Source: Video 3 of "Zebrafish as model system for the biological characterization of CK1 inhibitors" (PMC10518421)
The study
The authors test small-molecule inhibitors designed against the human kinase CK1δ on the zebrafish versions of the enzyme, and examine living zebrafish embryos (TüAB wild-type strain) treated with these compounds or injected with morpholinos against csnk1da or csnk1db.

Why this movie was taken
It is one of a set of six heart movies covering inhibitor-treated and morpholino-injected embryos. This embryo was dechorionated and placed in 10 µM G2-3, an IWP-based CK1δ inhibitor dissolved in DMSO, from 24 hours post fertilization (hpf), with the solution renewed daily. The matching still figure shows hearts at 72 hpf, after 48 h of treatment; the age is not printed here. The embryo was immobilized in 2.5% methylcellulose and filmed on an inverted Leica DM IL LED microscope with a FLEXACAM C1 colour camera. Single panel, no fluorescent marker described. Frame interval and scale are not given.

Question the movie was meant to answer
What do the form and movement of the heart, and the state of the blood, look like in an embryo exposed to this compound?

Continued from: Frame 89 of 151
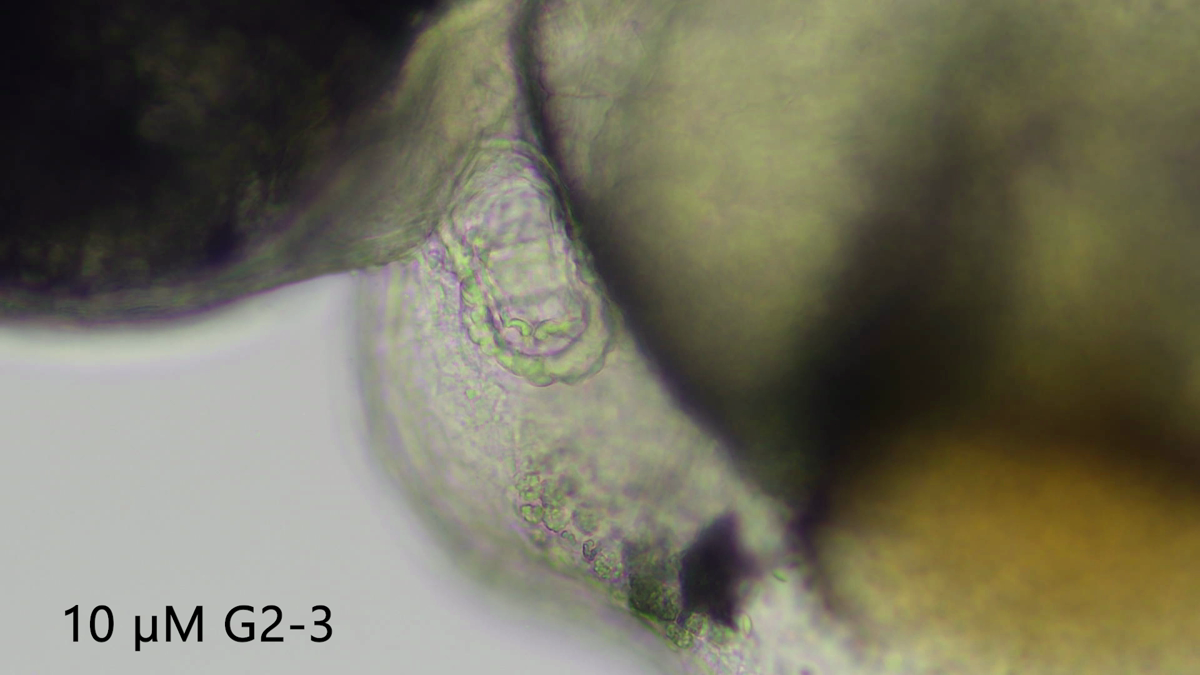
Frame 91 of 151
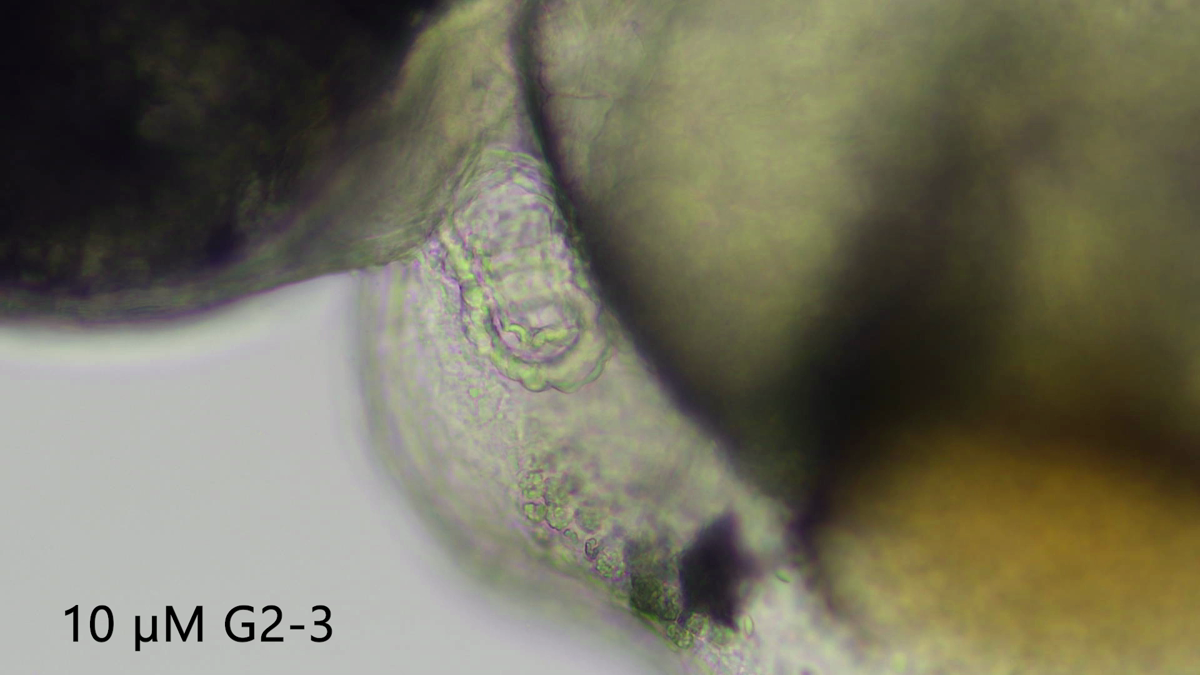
The contraction is still building in the lower chamber: its inner lining closes a little further, and its muscle draws the upper part toward the tip. The two arched folds crowd closer as the inner ring narrows slightly, while the scalloped myocardial rim keeps nearly its full width. The tip eases outward only a little, carrying the folds with it.

The upper part slides further than the tip does, so the lower chamber is shortening along its length as well as closing. The upper arch gains fine wrinkles but no coarse mottling, so its muscle is probably being pulled passively and has not yet contracted. Tilting of the whole heart could add to this shift. The same stage came about 46 frames earlier, and its return at nearly the same interval with the same fold pattern points to a regular rhythm, as far as two beats can show. No blood cells visibly leave the narrowing lumen.

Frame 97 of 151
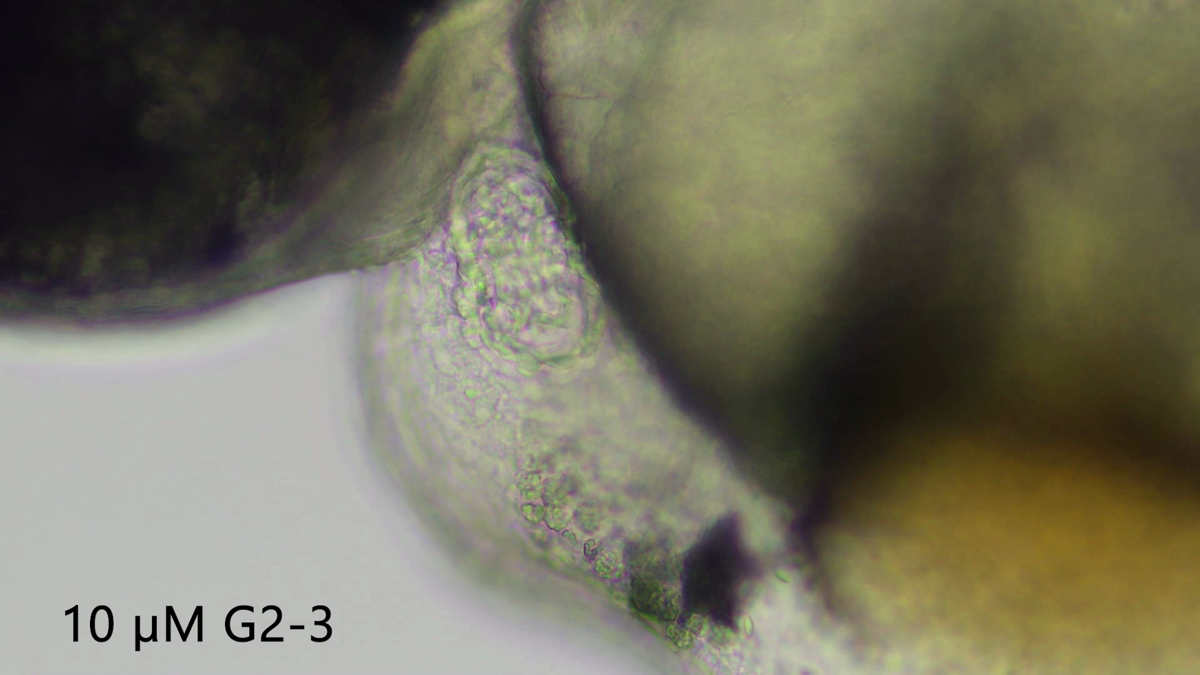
The contraction now takes hold of the upper part while the lower chamber starts to let go. Coarse mottling spreads through the upper part over about three frames as its muscle cells probably shorten and bunch. Its wall then draws inward, giving a narrower, rounded outline. That inward movement again favours active contraction there, starting roughly six frames after the lower chamber first tightened.

The lower tip holds at first, then pulls back toward the head end from the moment the upper part begins to bunch. The upper muscle is therefore probably tugging the lower chamber toward it. Meanwhile the lower lining, crumpled midway, begins to open into a paler, rounder ring and the gap outside it thins, consistent with early relaxation.

This alternation fits an atrium relaxing as a ventricle contracts, and the impulse has crossed between the parts in both beats seen in full so far, though delayed conduction along one tube remains possible. No blood cells visibly pass between the two parts.

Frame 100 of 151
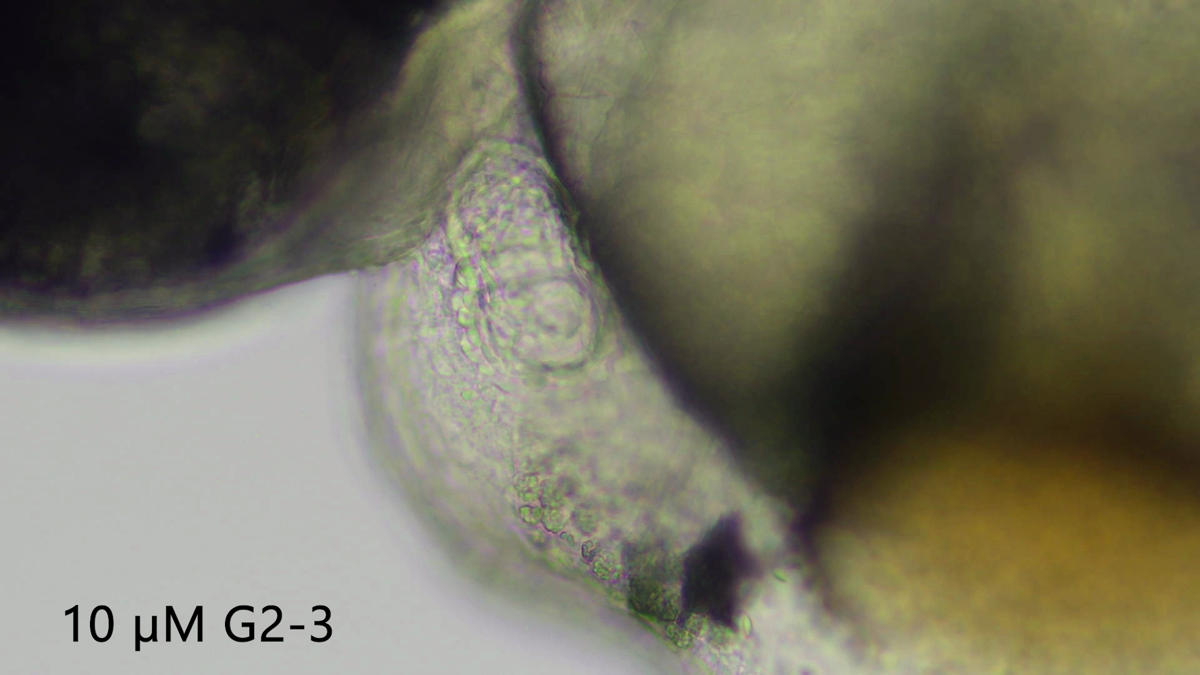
The lower chamber lets go while the upper part is still mostly contracted, so the two parts are again out of step. Within about one frame the crumpled inner lining opens toward a smooth ring, and the scalloped rim evens out over the next one or two, as its muscle cells probably clear calcium and stop pulling. The tip barely extends, so the lumen again reopens inside a nearly fixed outer wall. A small curved fold stays in place within the ring, more like lining or cushion tissue than a drifting blood cell.

The upper part keeps its bunched cells near the head end, but the mottling softens next to the lower chamber, where transverse bands and a curved border become clearer. Relaxation may be spreading upward, and the border could mark the junction between chambers, though tilt or focus might also reveal it.

The same stage came about 46 frames earlier, so relaxation is as regular as contraction. No blood cells visibly enter the reopened lumen.

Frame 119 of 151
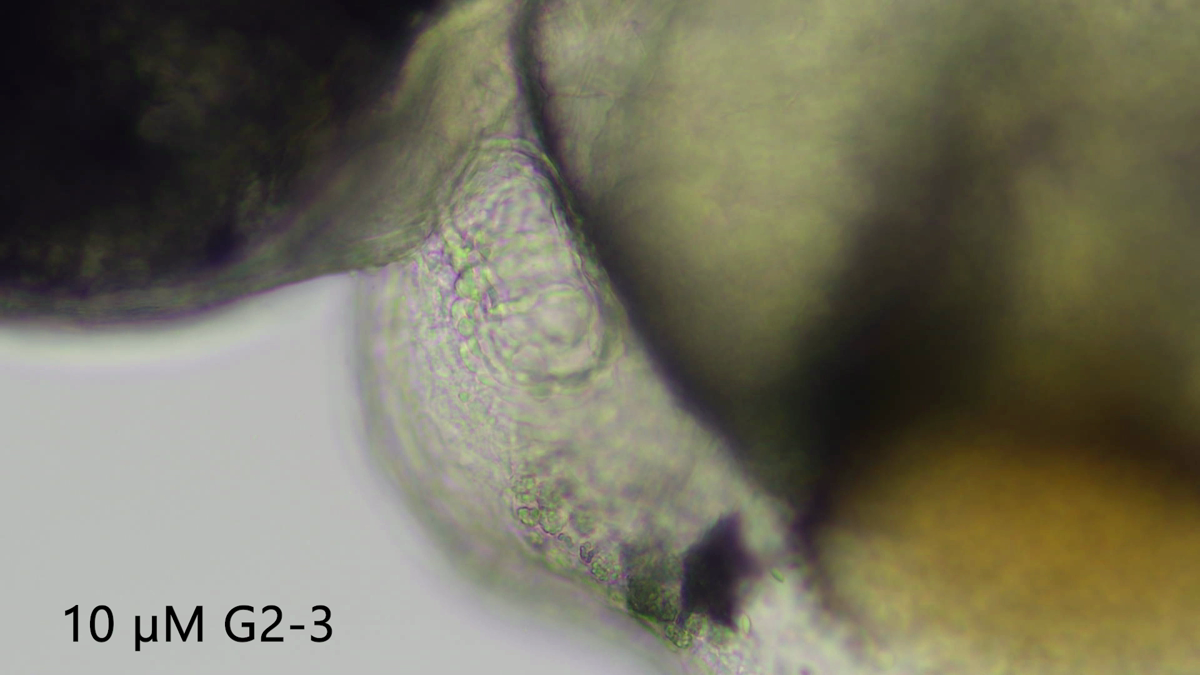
Relaxation finishes in the upper part, and the heart settles into its third long rest. The upper part loses most of its coarse mottling within about three frames and its outline broadens slightly, as expected when its muscle cells lengthen after the lower chamber has already begun to let go. As that tension goes, the lower tip and its yolk-side wall move outward, mostly in the first six frames, then hardly at all. This delayed extension supports the idea that the upper muscle had been holding the lower chamber up, though filling and passive recoil probably contribute.

The inner ring grows less than the outer wall, so the gap at the tip reopens; cardiac jelly or fluid may be moving back. The curved border and transverse bands between the parts persist while everything is slack, suggesting a lasting fold or chamber junction rather than a passing contraction edge. The bead-like cells keep their order, and no blood cells visibly enter.

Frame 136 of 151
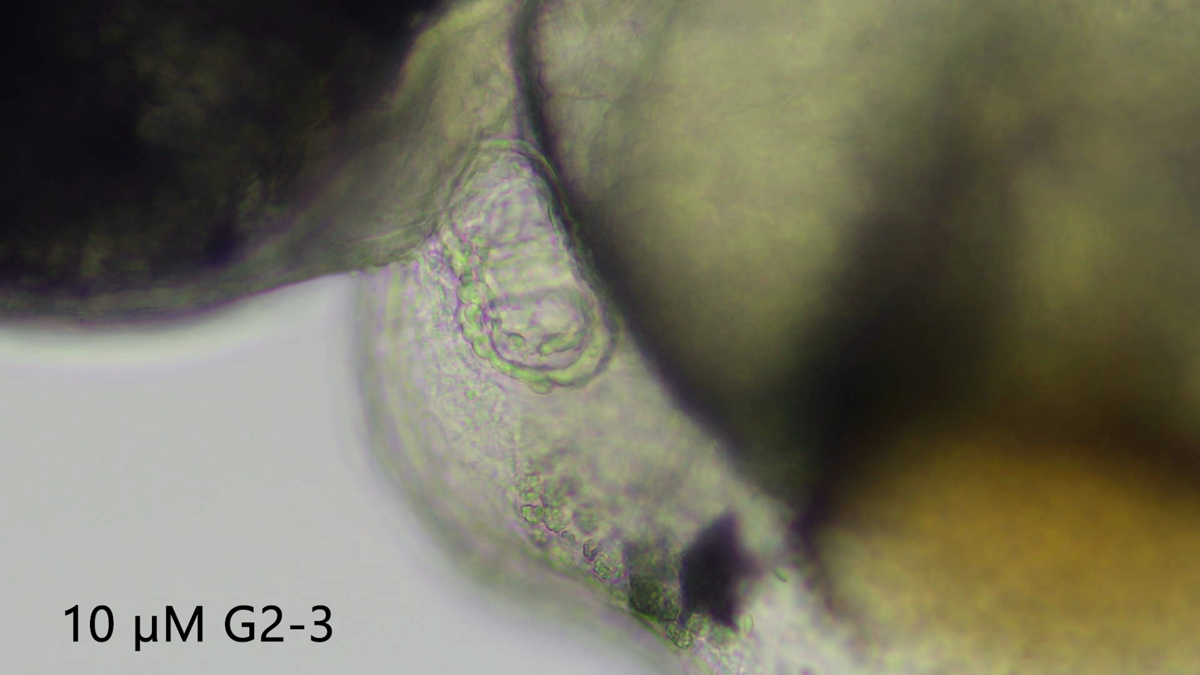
The heart starts its third full beat in this movie, with the lower chamber again leading. The myocardium rests almost unchanged for about 15 frames, then contracts within the last two: its rim becomes scalloped and the inner lining buckles into the same two arched folds. The pericardial side moves inward while the tip and yolk side hold their place, so early force again closes the lumen without pulling in the tip.

The upper part keeps its transverse bands without coarse mottling, so its muscle has probably not yet been activated. That is the third lower-first onset, which favours a consistent conduction direction, probably atrium to ventricle, though a single delayed tube remains possible. This contraction starts about 48 frames after the last one, which itself came after about 45. The two intervals are close, suggesting a slow but fairly steady pacemaker rather than beats dropped at random.

The bead-like cells now line up with the scalloped rim, which suggests that at least some are heart-wall cells. No blood cells are visibly driven out.

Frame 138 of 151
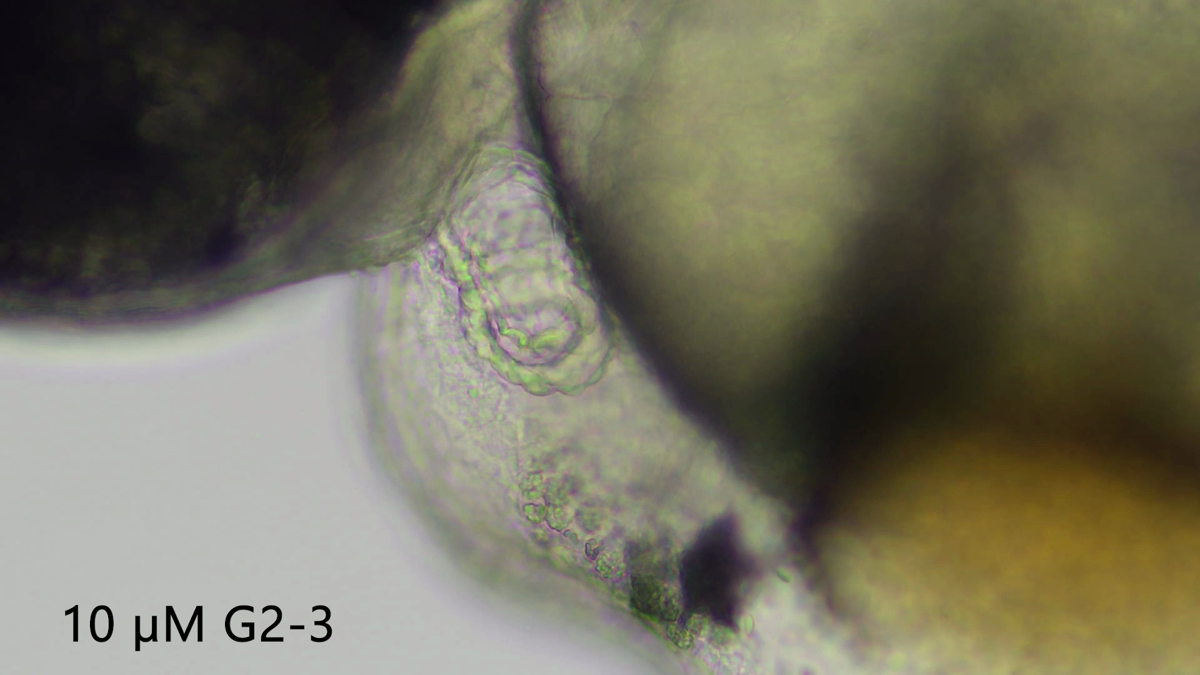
The lower chamber completes its early squeeze, closing mostly from the inside. Within two frames the two arched folds meet and merge into one crumpled band, and the inner ring narrows, while the scalloped muscle rim stays almost as wide. The pale gap widens, most on the yolk side, for the third beat running. That repeatable asymmetry suggests the soft layer, probably cardiac jelly, is thicker there or the lining is less firmly held, though a tilted view could exaggerate it.

The upper part is again drawn toward the tip, by more than the tip itself eases into the pericardial space. The lower chamber is therefore probably shortening along its length and pulling on its neighbour, with some shift or tilt of the whole heart added. The transverse bands in the upper part sharpen and new wrinkles appear under its arch, but full coarse mottling is absent, so its own contraction has probably not begun. No blood cells visibly leave the closing lumen.

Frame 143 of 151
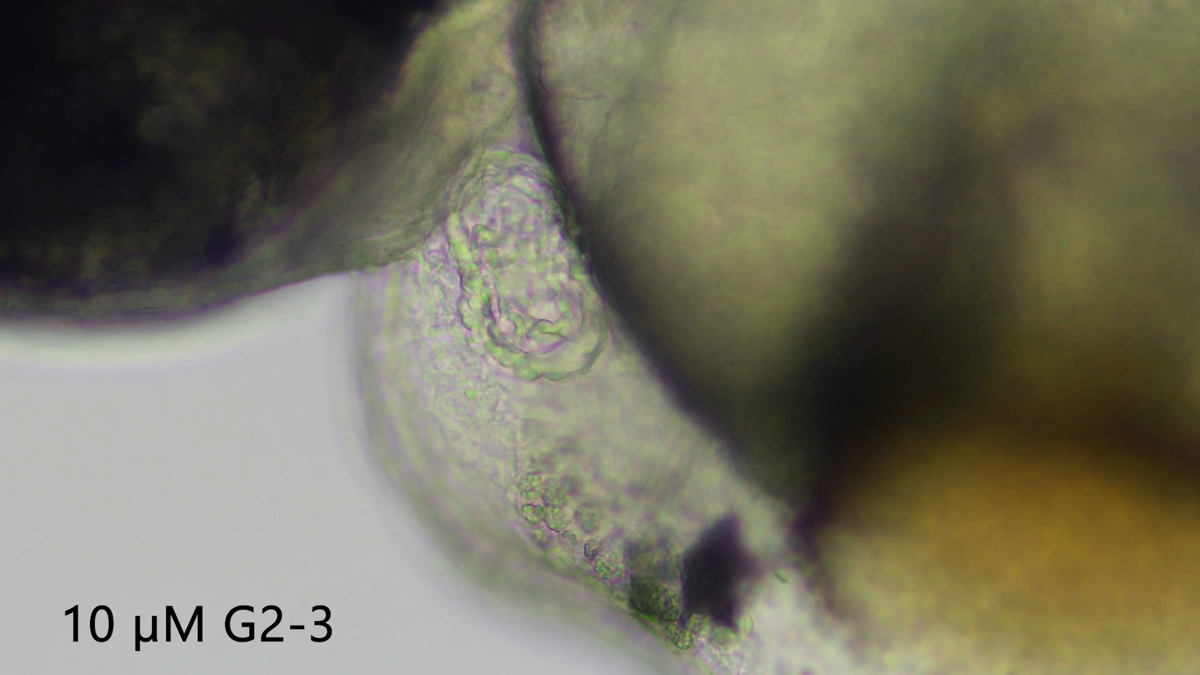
The contraction passes from the lower chamber to the upper part for the third time. The lower chamber holds its squeeze almost unchanged for about two frames. The upper part then turns coarsely mottled over the next three, and its wall draws inward as its muscle cells probably shorten and bunch. This begins about six frames after the lower chamber first tightened, the same delay as in the two previous beats, so conduction between the parts is reliable. Whether it is slow in absolute terms cannot be told without the frame rate.

The lower tip pulls toward the head end just as the upper part bunches, again suggesting that upper muscle tugs it. The lower lining splits from one crumpled band into several folds, and its upper border blurs, perhaps as early release and this pull reshape it together.

The transverse bands break up as the upper part contracts. Some may therefore be folds or wall texture of the slack state, while a fixed junction could simply be hidden by the bunched cells. No blood cells visibly cross between the parts.

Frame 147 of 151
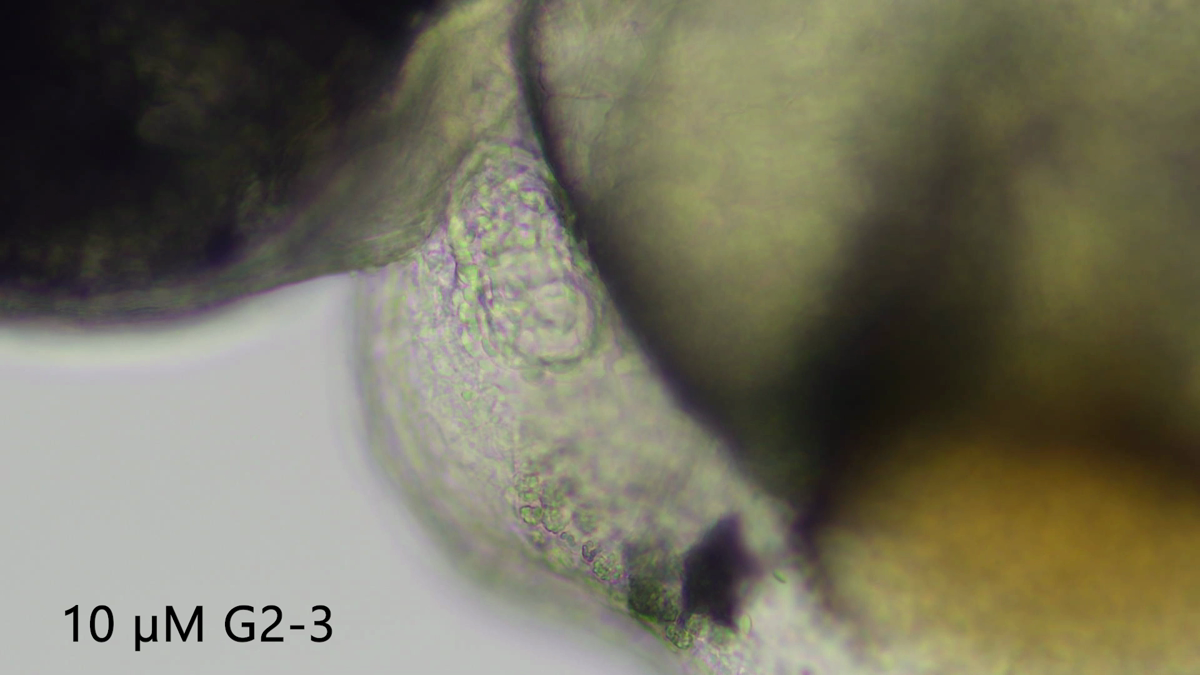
The two parts of the heart move into opposite phases for the third time: the lower chamber relaxes while the upper part reaches its fullest contraction. The upper muscle cells bunch into coarser mottling over the first two or three frames and stay that way. Meanwhile the lower lining loosens from several folds into a paler lumen, then opens within the last frame into a nearly smooth ring, as the muscle around it probably clears calcium. The tip is drawn further headward first and barely extends afterwards, so the ring reopens into the thinning gap, again consistent with displaced cardiac jelly.

This stage recurs 46–47 frames after the previous one, so release is as regular as contraction. Transverse bands return just above the lower chamber while the upper part is still contracted, so they are not only folds of slack wall, and a chamber junction there remains possible. Even with the upper part squeezing and the lower lumen open, no blood cells visibly move between them.

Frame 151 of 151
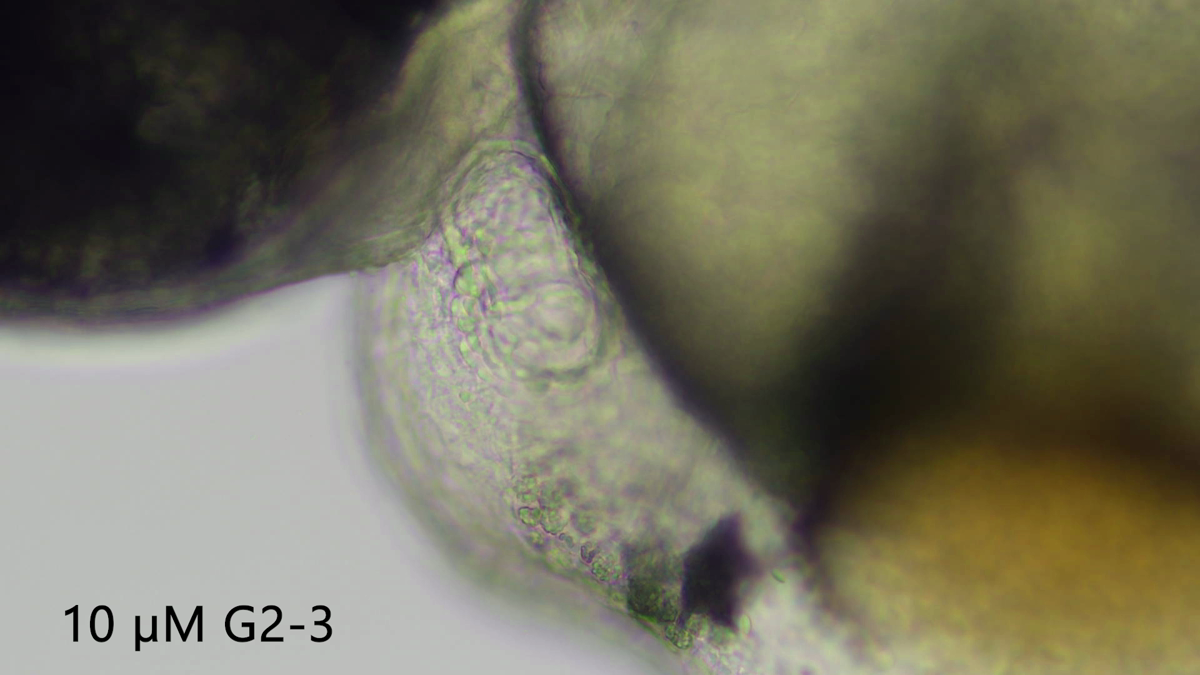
The upper part now relaxes after the lower chamber, completing the third full beat. Its coarse mottling softens from the next frame and is mostly gone within two or three, while its head-side wall moves outward as the muscle cells probably lengthen. The lower tip extends over the same few frames, most of it in the first two, and then slows. That timing again suggests the contracted upper muscle was holding it up, with recoil and filling also contributing. The bead-like cells separate into rounded bodies along the lengthening wall, as attached cells should.

The curved border above the lower ring persists through this release, favouring a real chamber junction, though valve tissue cannot be identified. Over three beats this heart keeps a slow, lower-first rhythm with reliable conduction, yet no haemoglobin-tinted blood ever enters it, whereas blood fills and leaves the DMSO-control heart with each beat. The probable blood pool against the yolk neither empties nor refills as the heart beats, and the pericardial bulge remains. Weak pumping or a blocked inflow could each explain this. With one embryo per condition, the contrast fits an effect of G2-3 but does not prove it.

